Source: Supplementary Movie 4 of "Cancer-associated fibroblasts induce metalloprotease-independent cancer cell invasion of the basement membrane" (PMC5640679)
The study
The authors ask whether cancer-associated fibroblasts (CAFs), taken from human colon tumours, play a part in how colon cancer cells cross the basement membrane. Their model is a sheet of mouse mesentery stripped of its own cells, with human HCT116 colon cancer cells plated on one side and CAFs embedded in a type I collagen gel on the other.

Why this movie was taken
It is the early part of long-term live imaging of this co-culture, with no drug added, seen in x/y (face-on) view. Three panels side by side: left, CAFs from patient 1 labelled with a vital membrane dye (DiI, red); middle, the mesentery seen by reflected light (grey); right, cancer cells expressing cytoplasmic GFP (green). Two-photon microscope, an image every 15 min, z steps of 1 µm. Imaging began after 2 days of co-culture and lasted about 67 h; the printed clock runs from 0 h to 66 h. The scale bar length is not given, nor whether each panel is one plane or a projection.

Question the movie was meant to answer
How do the cancer cells, the CAFs and the mesentery behave in the plane of the sheet during the early days of co-culture?

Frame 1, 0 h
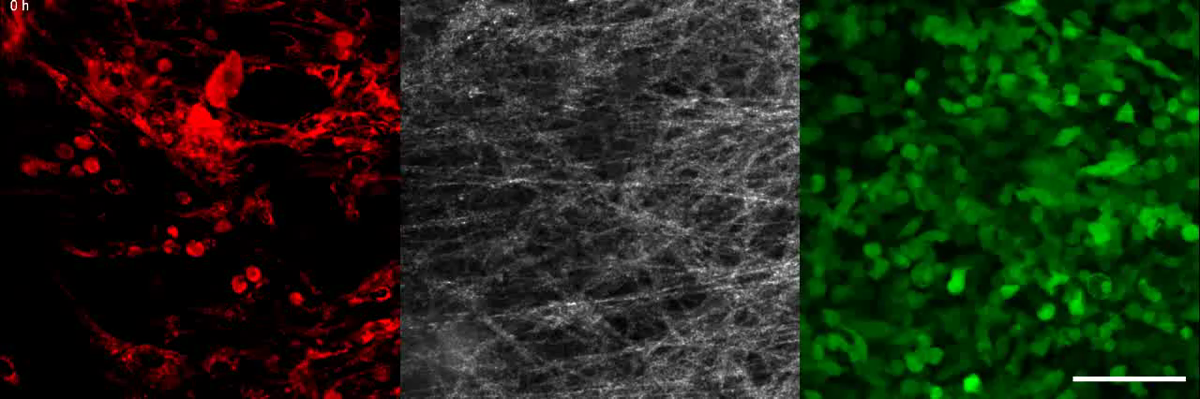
The mesentery is the barrier in this system: a sheet of extracellular matrix, stripped of its own cells, that separates colon cancer cells from fibroblasts much as basement membrane separates an epithelium from its stroma. Basement membrane is a tight network of laminin and type IV collagen, too fine-pored for a cell to squeeze through easily. In other systems, cells cross it by cutting it with proteases, by pulling and pushing its fibres apart, or both. The experiment asks whether CAFs help open the way.

After two days of co-culture, the HCT116 cells form a crowded, almost continuous layer of rounded and elongated cells, with GFP levels varying from cell to cell. The mesentery is still a continuous mesh of crossing fibres, without an obvious breach. Reflected light mostly reports fibrillar collagen, so damage to the thin basement membrane itself could go unseen.

The CAFs are patchily distributed. Many are spread, with long processes and DiI in granules, probably dye taken into endosomes, and they crowd into a dense cluster beside almost empty areas. Scattered round DiI-labelled bodies are probably CAFs not yet spread, or dying ones; dye picked up by cancer cells is also possible. Face-on, one frame cannot show whether any cell has crossed.

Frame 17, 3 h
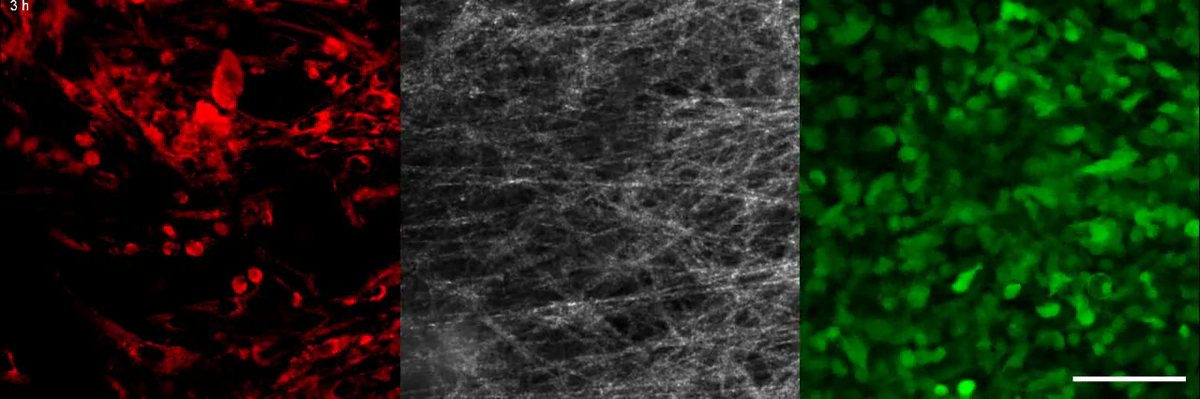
The CAFs remodel their shape faster than they relocate. Along the edge of the dense cluster, elongated cells and their processes gradually change outline, and more spindle-shaped profiles become visible near the upper and lower margins, while the cluster itself stays put. This fits actomyosin-driven extension and retraction by cells anchored to matrix, though a slight focus shift could also bring processes into view. Most of the round DiI-labelled bodies hold their place and do not spread, which makes inactive or dying cells somewhat more likely, although 3 h is short.

The HCT116 cells remain a continuous layer but shift and change shape within it; one bright cell becomes more tapered. Fewer small round profiles are distinct, so cells may be flattening or packing differently, again with focus as an alternative.

The same mesentery fibres and crossings persist, with no clear opening. Any CAF pulling or proteolysis has therefore not visibly reorganised the fibrillar mesh yet; finer basement membrane damage remains untested.

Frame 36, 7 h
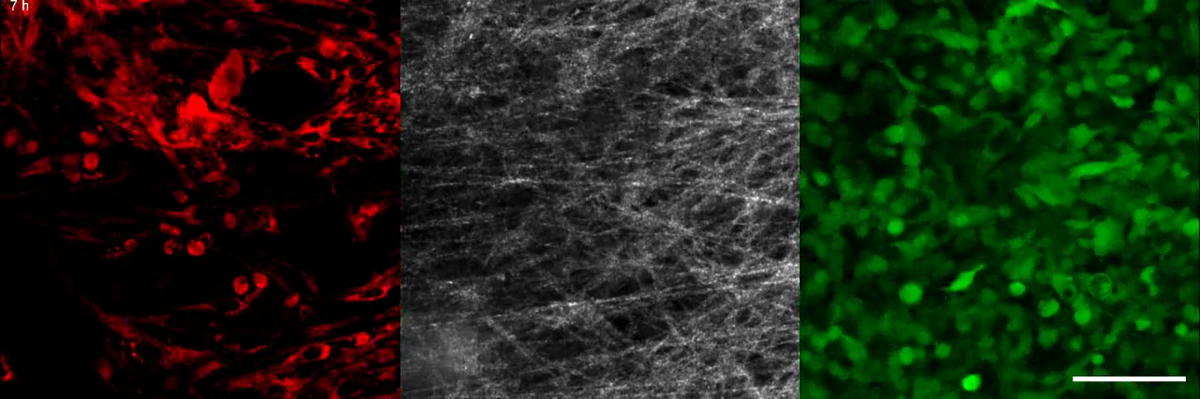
The CAFs at the dense cluster are reorganising from a loose lacework into a more tightly connected group. DiI-labelled cell bodies and processes along its lower margin progressively draw into a smooth, continuous band, strongest in the last two hours, while the network below it thins. The outline looks taut, as if neighbouring CAFs were pulling on one another and on collagen by actomyosin contraction, but tension is not measured here. CAFs also line the neighbouring cell-poor area more continuously, giving it a rounder border.

Most round DiI-labelled bodies still neither spread nor travel, strengthening the case that they are inactive or dying.

The HCT116 layer is becoming less uniform: elongated cells group right of centre around a dimmer patch, and more rounded cells stand out below. Rounding could reflect division, loosened attachment or a focus change.

The mesentery keeps its main fibres and crossings, so CAF rearrangement has not yet visibly displaced or opened the fibrillar mesh.

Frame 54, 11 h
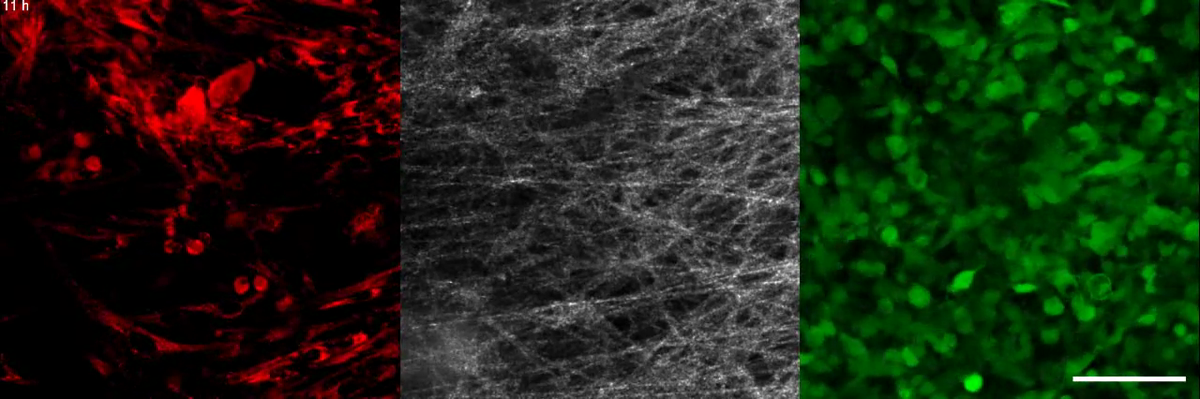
The CAF cluster keeps remodelling, but the smooth lower band seen at 7 h breaks into granular, frayed processes by about 9 h, so that tightening was transient. Over the same hours the large oval CAF tilts steadily beside its very bright neighbour, and processes below the cluster become more strand-like. This suggests that adhesions and pulling directions are being renewed, probably by actomyosin, while the cluster remains in place. Spindle-shaped CAFs also become more prominent near the lower margin.

A dim diagonal strip becomes clearer in the mesentery, roughly matching the position of these two bright CAFs. They may be displacing or locally thinning fibres, or occupying the same plane; shadowing or a depth change could look alike. The surrounding fibres and crossings persist, so this is not evidence of a breach.

The HCT116 layer rearranges locally, while its elongated group and dimmer patch remain. Several round DiI-labelled bodies, including a close pair, still neither spread nor migrate.

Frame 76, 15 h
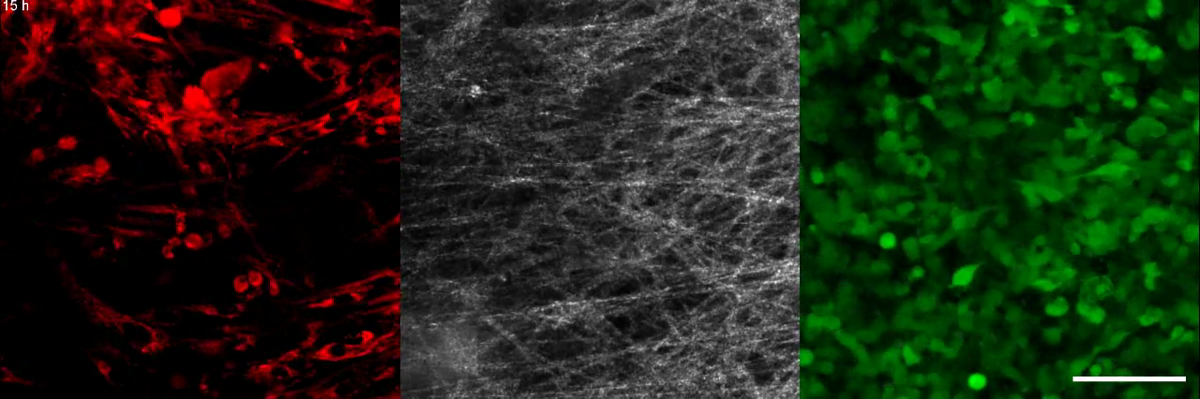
The CAFs keep pulling themselves into oriented strands while their cluster stays anchored. The network at its lower right flank becomes denser, and thin parallel processes sharpen beside the stationary chain of round bodies. Spindle cells along the lower margin resolve into bodies with dark, dye-excluding centres, probably nuclei. Persistent adhesion to matrix with local extension and retraction would explain this, although depth drift could expose new cell parts.

The very bright CAF shrinks in profile as strands spread from its base, whereas its oval neighbour barely moves. A compact, bright DiI-labelled body appears at the upper margin by 14 h, perhaps a rounded CAF or one entering the plane.

In the HCT116 layer, one cell becomes a compact bright sphere by 14 h, possibly entering mitosis. Another near the lower edge stays round throughout, longer than ordinary mitosis usually lasts, so detachment, arrest or death is likelier there.

The mesentery's fibres and dim diagonal strip persist without obvious widening, so progressive thinning gains no support.

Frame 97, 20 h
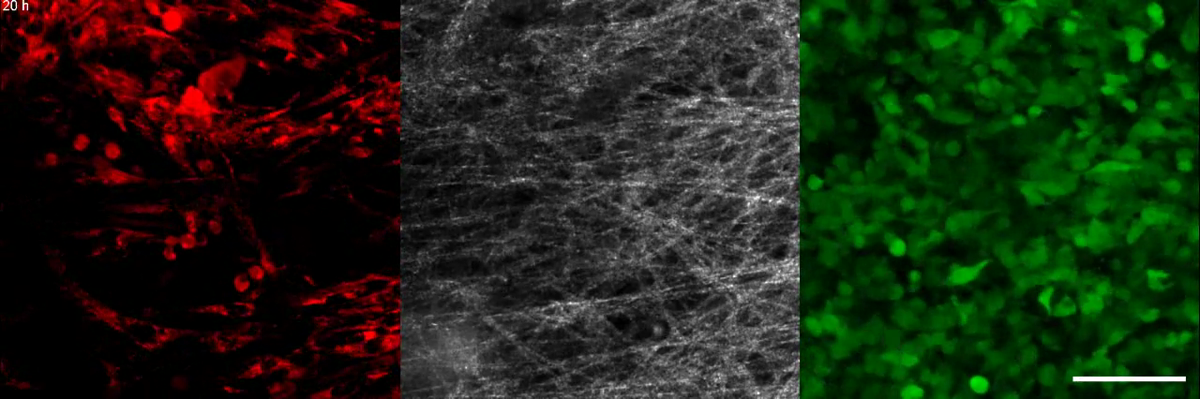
The CAFs now act across the cell-poor area beside their cluster. One spread CAF draws out into a spindle along a thin process pointing toward the cluster, then its body shifts that way. The round DiI-labelled body that overlapped it separates by about 17 h. Two other round bodies drift the same way while keeping their spacing, yet the very bright CAF barely moves. This shared local movement suggests that CAF traction is dragging collagen gel with passive bodies in it, though slow migration is possible. A long diagonal strand also sharpens between the cluster and the lower round pair, probably a CAF process.

In the mesentery, a round reflective profile emerges within a darker gap near the lower margin from about 17 h and persists. It could be a cell or debris in the mesh; crossing is not shown. The main fibres hold their positions.

Within the persisting HCT116 layer, a large profile that since 0 h has shown a thin GFP rim around a smaller bright body loses its rim by about 18 h, while the body inside broadens. It resembles a cell inside another cell or a vacuole that then collapses or leaves the plane. The compact sphere remains round without visible daughters, weakening the earlier suggestion of mitosis.

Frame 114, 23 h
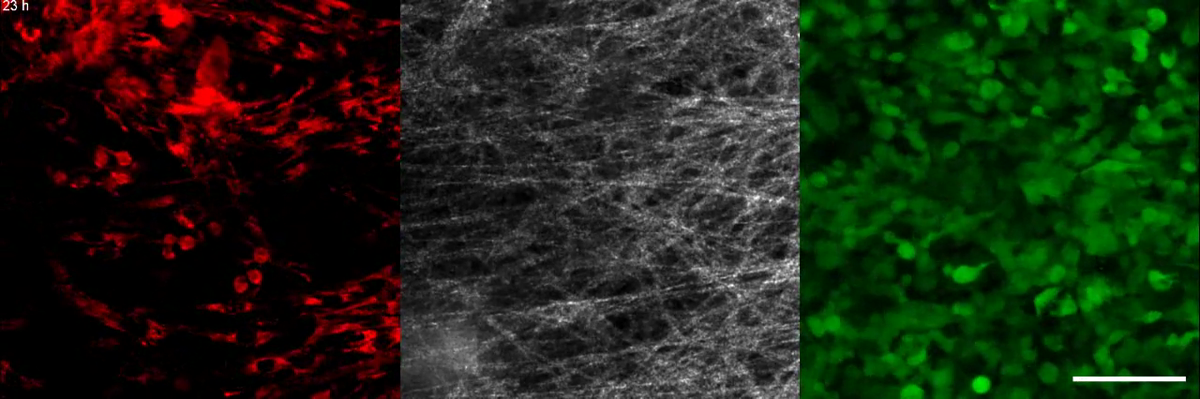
Some CAFs are letting go and rounding up while others stay spread. The spindle CAF in the cell-poor area withdraws its processes and compacts almost in place. The three nearby round bodies move toward it, and two close the spacing they previously kept, while the chain below barely moves. This supports local contraction of the collagen around that CAF, although slow migration is still possible. The long diagonal strand also fades as its lower end becomes a dye-rimmed round body, probably a CAF retracting its process. Thus not all round bodies need be cells that never spread; some probably are recently retracted CAFs.

The very bright CAF flattens at its base into a broad band after about 22 h, as its oval neighbour swings more upright, suggesting renewed pulling there.

In the mesentery, the round reflective profile fades by about 21 h, so it did not persist as I suggested. The dark gap remains and the main fibres hold.

The HCT116 layer stays continuous; its compact sphere dims without visible daughters.

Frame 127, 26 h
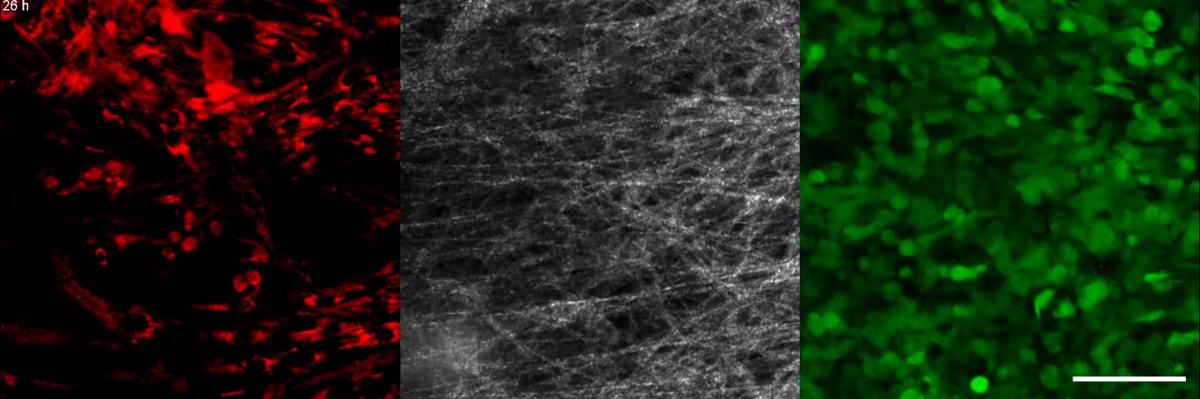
The CAFs keep gathering locally while the ends of the cluster reorganise. In the cell-poor area, the round pair closes onto the compacted CAF beside it, which barely moves, and a neighbouring body stretches into a short link with the group. The chain below again holds still, so local pulling through collagen or cell contacts remains likely. Nearby spindle bodies shorten or turn, so cells here are still active.

Below the very bright CAF, processes draw around small dye-free spaces by about 25 h and keep that shape. These may be CAF nuclei, or pockets enclosed by CAF membrane. A broad curved CAF and a dye-rimmed body at its end stand out near the lower margin.

The mesentery's main fibres hold, and its dark gap does not widen, so progressive opening there gains no support.

The HCT116 layer stays continuous. Its cells shift and change shape one by one, but the share of dark space among them does not change, so the layer is neither breaking up nor thinning here.

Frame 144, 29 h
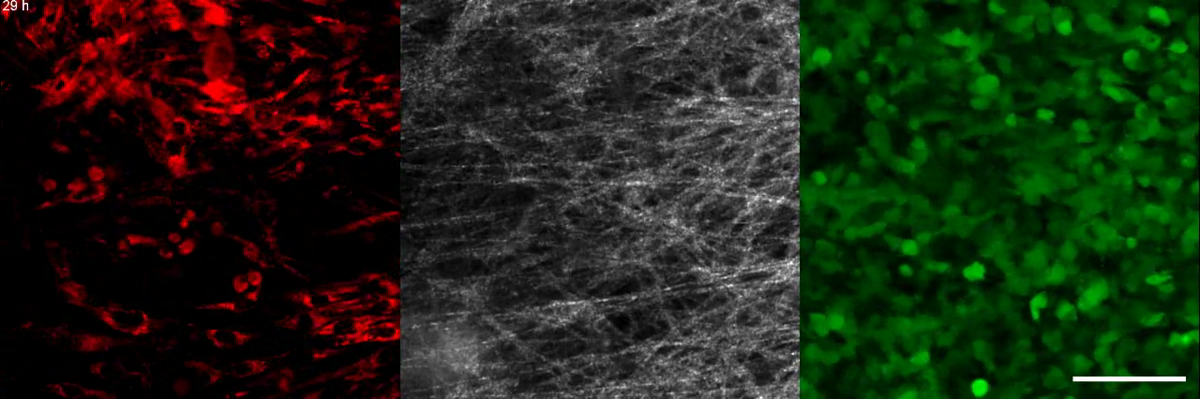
The CAFs bridge outward from the cluster while some of their earlier contacts loosen. A broad, weakly labelled extension lengthens from the cluster's lower edge until it meets the CAF beside the two dye-free spaces. That wedge-shaped CAF shifts slightly away from the cluster and shortens its tail. The spaces keep their shape, which fits nuclei or stable enclosed pockets.

A thin strand linking this CAF's tip with the gathered round bodies is clearest around 27 h, then fades. As it fades, the group opens, loses its long tail and drifts away from the cluster, giving back most of the distance it had gained by 24 h, so the gathering seen through 26 h was reversible. Loss of a pulling connection is a plausible cause, though traction from the far side could do the same.

In the mesentery, a small darker pocket becomes clearer near this group and stays. Local fibre displacement is possible, but a depth change is too, and the main fibres hold.

The HCT116 layer stays continuous; one elongated cell compacts.

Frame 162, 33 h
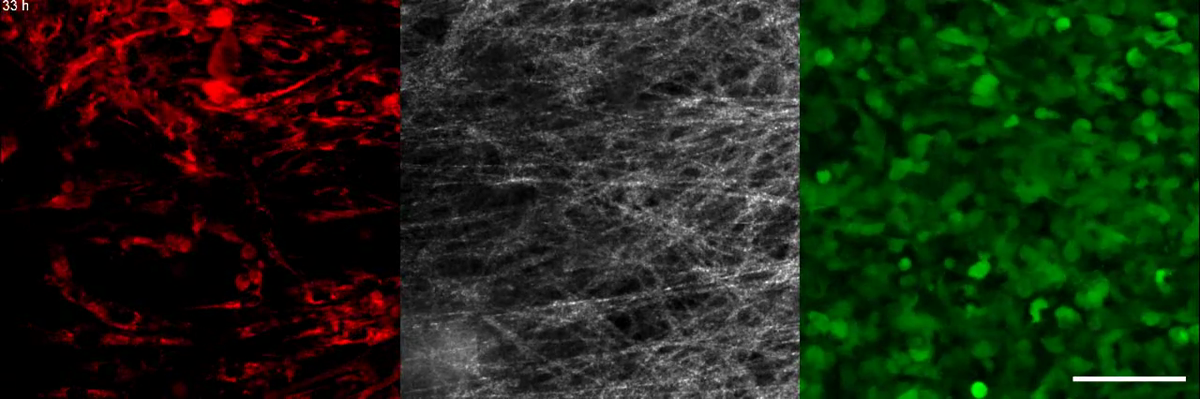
The round CAFs are spreading again. In the gathered group, separate round bodies give way to a flatter wedge by about 32 h, with one round body still beside it. From about 31 h, the chain below follows: one body stretches into a spindle, a neighbour becomes elongated, and others merge into a compact mass. Renewed adhesion and protrusion would explain this, so my reading of these bodies as mostly inactive or dying now looks wrong for several of them, though fading outlines partly suggest a depth change.

The lower dye-free space loses its rim while the upper one persists, so the lower one was probably an enclosed pocket that opened. Long aligned processes extend below the very bright CAF by 33 h.

In the mesentery, a fibre segment bordering the dark pocket brightens and curves beside the spreading group. CAF traction may be bundling fibres there, but the reflection depends on angle and depth, and no breach is shown.

The HCT116 layer stays continuous; one cell extends a tapered tail, then largely loses it.

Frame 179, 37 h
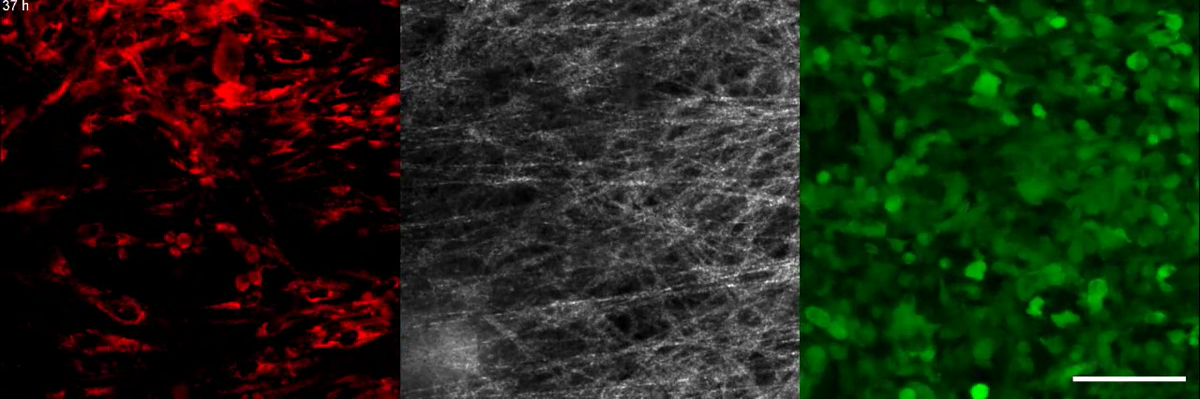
The CAFs keep switching between pulling and releasing along the cluster's edge. On the side facing the cell-poor area, fragmented processes join into an arched strand by about 35 h, then its lower limb breaks into separate granular pieces by 37 h. The broad sheet behind it thins into narrow strands, while the forked lower tip stays anchored. Contraction followed by failing adhesions would explain this, though a depth shift could contribute.

The gathered group moves on: the wedge it formed by 33 h draws out into a spindle and travels steadily away from the cluster, by about half its own length, so re-spreading led to migration. In the chain below, the compact mass resolves into distinct dye-rimmed round bodies by about 35 h, so that merging was temporary or an effect of focus. The curved CAF near the lower margin broadens around an oval, dye-excluding centre, probably its nucleus. Overall the CAFs have become more parallel since 15 h (alignment index 0.19 then, 0.30 now; 1 is fully parallel).

In the mesentery, the fibre segment beside the dark pocket dims, while the pocket neither widens nor closes, which weakens the case for lasting bundling. The main fibres hold.

The HCT116 layer stays continuous, with local shape changes and no evident invasion in this plane.

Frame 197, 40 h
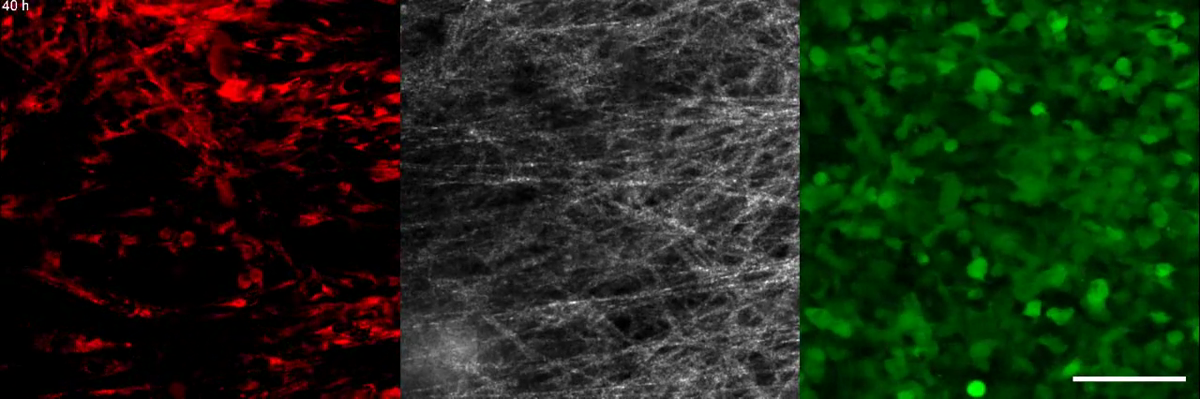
The CAFs are rebuilding a contractile-looking border around the cell-poor area. Along its upper side, fragmented processes extend toward one another from about 38 h and join by 40 h into a continuous strand running into the cluster. Near the lower margin, the curved CAF that surrounded an oval dye-free centre narrows into a long curved strand. Renewed adhesion and pulling would explain both, though depth drift may hide the nucleus. The spindle that left the gathered group keeps migrating away from the cluster until it reaches the edge of the field.

In the chain, one CAF compacts into a small ring whose DiI breaks into beads, then collapses by about 40 h. Blebbing or death is possible, but so is rounding followed by re-spreading, or loss of focus. The neighbouring round bodies stay put. Beside the very bright CAF, its large oval neighbour thins from an oval to a crescent.

In the mesentery, dim patches become somewhat clearer where the CAF cluster and large oval CAF lie, while the pocket near the gathered group blurs. Local fibre displacement, shadowing and depth are not separable here; the main fibres hold.

In the continuous HCT116 layer, a bright angular cell and a crescent-shaped one become rounder, without visible division.

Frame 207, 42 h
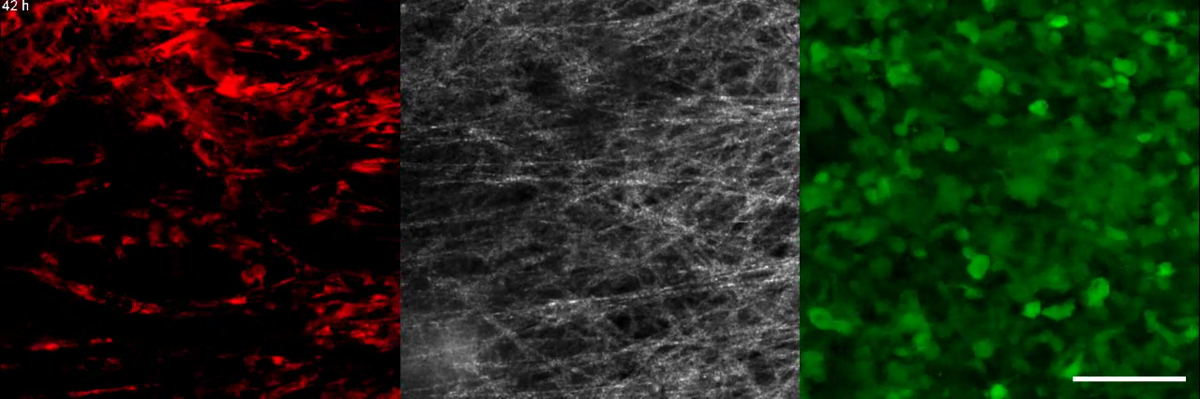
The CAFs lose the border strand they had just rebuilt. It thins and parts by about 41 h. By 42 h a compact, bright DiI-labelled body sits near the cluster, where the strand used to run in, and the cell-poor area extends further that way. Adhesion failure followed by actomyosin retraction would explain this, but not how fast it was: between two successive images here both cell layers change as much as they usually do in about 45 min, so time was probably skipped. In the same step, a diffuse sheet at the cluster's lower edge gives way to a rim around an oval dye-free space, perhaps a nucleus or an enclosed pocket. The very bright CAF stays anchored while its side process becomes more continuous.

In the HCT116 layer, the long-lived sphere near the lower edge proves to be a living cell. Late in the 41st hour it puts out a narrow extension; by 42 h it has spread about one diameter to the side, leaving a pale round shell that soon fades, and then rounds up again. It may have escaped from inside another cell, as engulfed cells sometimes do in entosis (PMC10907354), or simply re-adhered and crawled out of a pit.

The mesentery's main fibres and dim patches hold, so CAF retraction has not visibly opened the mesh.

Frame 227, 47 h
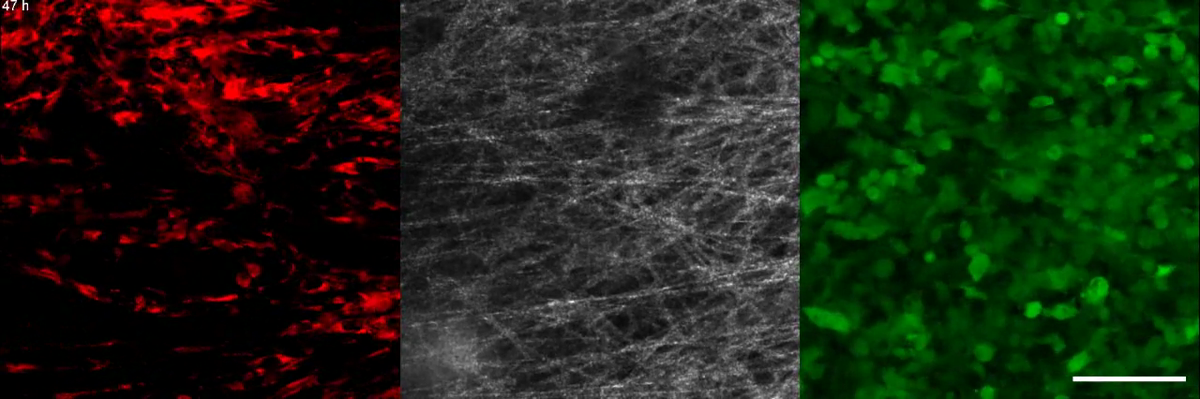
The CAFs are loosening the cluster's flank into smaller contacts. The streaked sheet facing the cell-poor area breaks progressively into a granular lacework from about 45 h, and a round DiI-labelled body appears at its long-anchored lower tip by 47 h, perhaps a CAF that has retracted. The compact body left when the border strand retracted stretches into two lobes around 44 to 45 h, then compacts again and looks more isolated from the cluster; no division is evident. Meanwhile another CAF extends a spindle into the cell-poor area, so protrusion continues alongside release. The large oval CAF, a crescent at 42 h, shrinks to a thin stalk above its very bright neighbour. Across the field the CAFs are more parallel than at 37 h (alignment index 0.38 against 0.30), part of this gained across the skipped images.

In the mesentery, the dim patch beneath the cluster fills in by about 45 h, while the one beneath the very bright, still-anchored CAF becomes larger and darker. I earlier said these patches held, but they now change in opposite ways. Local fibre displacement by that CAF is plausible, but so are shadowing and sheet tilt, and no breach is shown.

The HCT116 layer stays continuous; more rounded cells stand out, with focus a possible contributor.

